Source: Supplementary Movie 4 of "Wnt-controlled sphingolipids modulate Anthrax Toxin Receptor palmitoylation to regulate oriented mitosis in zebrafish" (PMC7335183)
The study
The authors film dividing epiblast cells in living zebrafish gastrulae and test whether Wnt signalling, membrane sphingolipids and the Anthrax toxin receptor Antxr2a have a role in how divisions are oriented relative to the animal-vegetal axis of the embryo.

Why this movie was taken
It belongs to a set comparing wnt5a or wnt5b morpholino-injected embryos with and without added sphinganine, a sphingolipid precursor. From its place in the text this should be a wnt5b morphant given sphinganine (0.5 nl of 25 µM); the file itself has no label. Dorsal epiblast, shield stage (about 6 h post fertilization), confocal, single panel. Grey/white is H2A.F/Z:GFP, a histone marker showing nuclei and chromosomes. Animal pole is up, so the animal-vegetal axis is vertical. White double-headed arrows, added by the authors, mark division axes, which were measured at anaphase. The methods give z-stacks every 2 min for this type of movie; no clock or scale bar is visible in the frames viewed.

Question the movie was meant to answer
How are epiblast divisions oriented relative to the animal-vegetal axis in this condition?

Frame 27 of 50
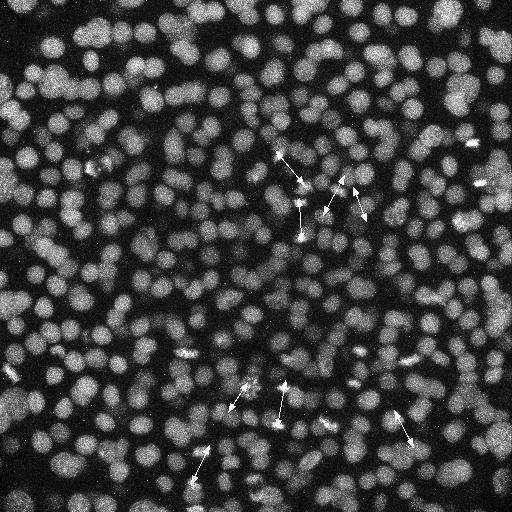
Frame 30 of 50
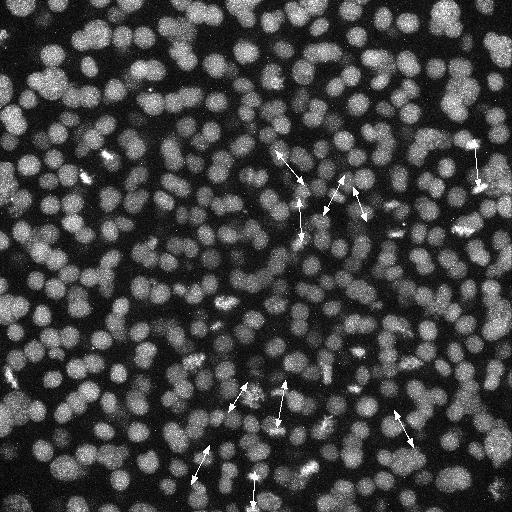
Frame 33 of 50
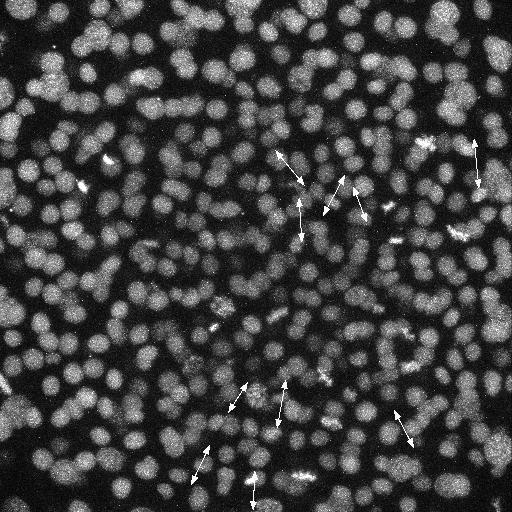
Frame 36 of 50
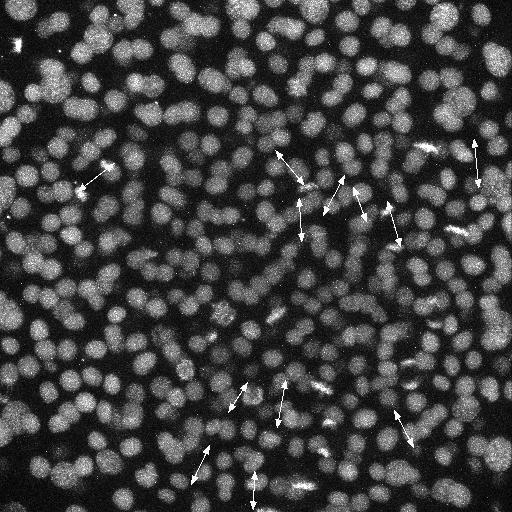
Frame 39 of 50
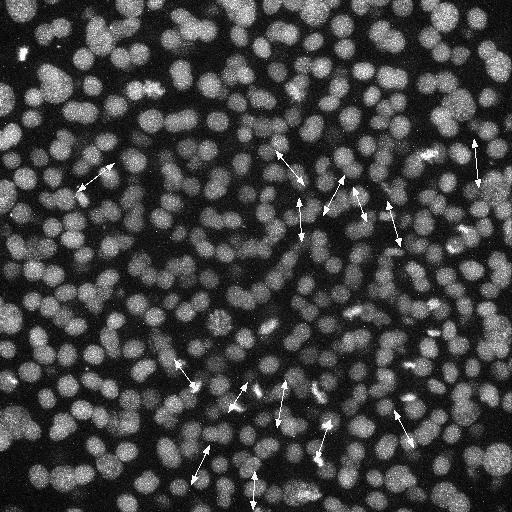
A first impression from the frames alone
Some division axes keep turning after the sister chromatids have parted. Seen: the upper-left sisters begin parting about 70° off the animal-vegetal axis, swing to 40-45°, and are marked near 50°. The right-hand pair turns from about 30° to about 8°. The lower-central pair swings from nearly transverse to about 50°. Most other pairs in the field hold their direction. Spindle orientation is usually treated as settled by anaphase, and the study scores it there, so a late swing changes both the mechanism and the measured angle. All three swings reduce the angle, but only one ends near the axis. Guess: cortical pulling on elongating asters continues into anaphase. Neighbour crowding, or a tilted spindle levelling in depth, could look the same.

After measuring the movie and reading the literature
Some divisions keep turning after chromosomes part
In films of living zebrafish gastrulae, 12 of 51 tracked divisions turned their axis by at least 15 degrees just after the chromosomes had parted; the cause is unknown, and a modest tendency to turn toward the embryo's main axis could be neither shown nor excluded.

The tests that would show why these divisions turn (depth tracking, membranes, microtubules, perturbation) cannot be run on these films, so the cause stays open. Nor is a tendency to turn toward the animal-vegetal axis settled.

What is seen is turning after the sister chromatids part. The upper-left pair swings from 67 to 41 degrees off axis and then slips back to 47. The lower-central pair goes from transverse to about 50 in two frames. The right-hand pair passes through the axis, from +14 to -8, rather than stopping on it. Over 18 divisions the median turn is 10 degrees and six reach 15. Most others do hold roughly steady, as the first reader said.

An independent measure supports real rotation: the chromatid plates turn with the line joining them (rho 0.69 in this movie), and agree in sign in 17 of 18 larger turns over three movies. The agreement is weaker in Movie 3 (0.49) and not significant in Movie 5 (0.29). Nearly all turning falls in the first one or two frames, when the sisters are closest and a neighbouring nucleus is easiest to confuse with one; counted from after that, no division here turns 15 degrees. Neighbours' movement predicts only about one degree.

The turning needs no sphinganine. In the wnt5b morphant 3 of 13 divisions turn at least 15 degrees, and one isolated pair swings from 28 degrees to transverse, away from the axis. In Movie 5, probably wild type, 3 of 20 do. That makes 12 of 51, one embryo per condition.

Across all 51, 20 move nearer the axis, 14 farther and 17 neither (p = 0.39). Among the 12 large turns, however, nine move nearer and three farther (p = 0.15), five to one in this movie. This goes against my reading of undirected turning, though divisions that start far off can regress toward the mean. Local contacts acting on an elongating cell remain my first choice, at about even odds; late correction toward the axis is a live rival.

The paper scores axes at anaphase and its polar plots carry no time course. Its spindle traces go on turning after the 'directed episode', without marking anaphase. The nearest known result is telophase correction in mouse skin; in frog gastrula, planar rotation reportedly stops at anaphase.

Arrows usually appear about five frames after parting, after most turning. Mean deviation barely changes (25 to 21 degrees here, 48 to 49 in Movie 3), so the paper's population result is not challenged, but single angles can depend on the frame.

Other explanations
1) Late A-V correction by cortical pulling (about 25%, raised). For: 9 of 12 large turns reduce the angle; both Movie 4 pairs starting above 60 deg turn toward. Against: p = 0.15; mean change only -3.5 deg in Movie 4 (p = 0.32), +1.0 in Movie 3, -0.9 in Movie 5; pair 'o' in Movie 3 swings 60 deg away; pair 9 crosses.
2) Localisation error or overlap with neighbouring nuclei (about 15% as the whole explanation). For: nearly all turning is in the first 1-2 frames; several large turners (5, 16, h) lie near another nucleus. Against: a check plate agreement and small method spread; isolated pairs 'o' and lower-central. The spread test does not catch a wrong neighbour being tracked.
3) Depth tilt (about 7%). Pure levelling in the vertical plane containing the pair leaves azimuth unchanged, but tilt can exaggerate a small rotation; z not available.
4) Tissue rotation or drift (about 3%). Drift is translation; neighbour flow about 1 deg.

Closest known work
Nearest: PMC6959978 (opened), telophase correction in mouse epidermis. Same: large reorientation after anaphase onset. Differs: relative to the basement membrane and corrective. Left as new: planar turning in zebrafish epiblast, counted, without proven direction.
PMC7394549 (opened): C. elegans anaphase spindle skew about 20 deg, from chiral flows; here mean signed turn is only +2 to +6 deg and handedness was not tested.
PMC3332010 (opened): Xenopus gastrula; planar rotation said to stop once anaphase begins; a contrast.
PMC11165716 (opened): Drosophila, neighbour compression reorients divisions in metaphase.
PMC7335183 (source, opened): directed spindle rotation, plotted without marking anaphase.
PMC4958339 (not opened): wing disc spindles vary before anaphase.

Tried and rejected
Bright-spot detector too noisy. First tracker failed on several pairs; reseeded and checked on montages. Drift sign wrong in checks, corrected in a check. Excluded: Movie 4 pair 17 and Movie 3 pair n (too few frames), Movie 5 pairs 16, 23 (bad tracks). Pairs were mostly those the authors marked, and first frames were chosen by eye, unblinded; one embryo per condition. Frame interval not confirmed, so times are in frames.

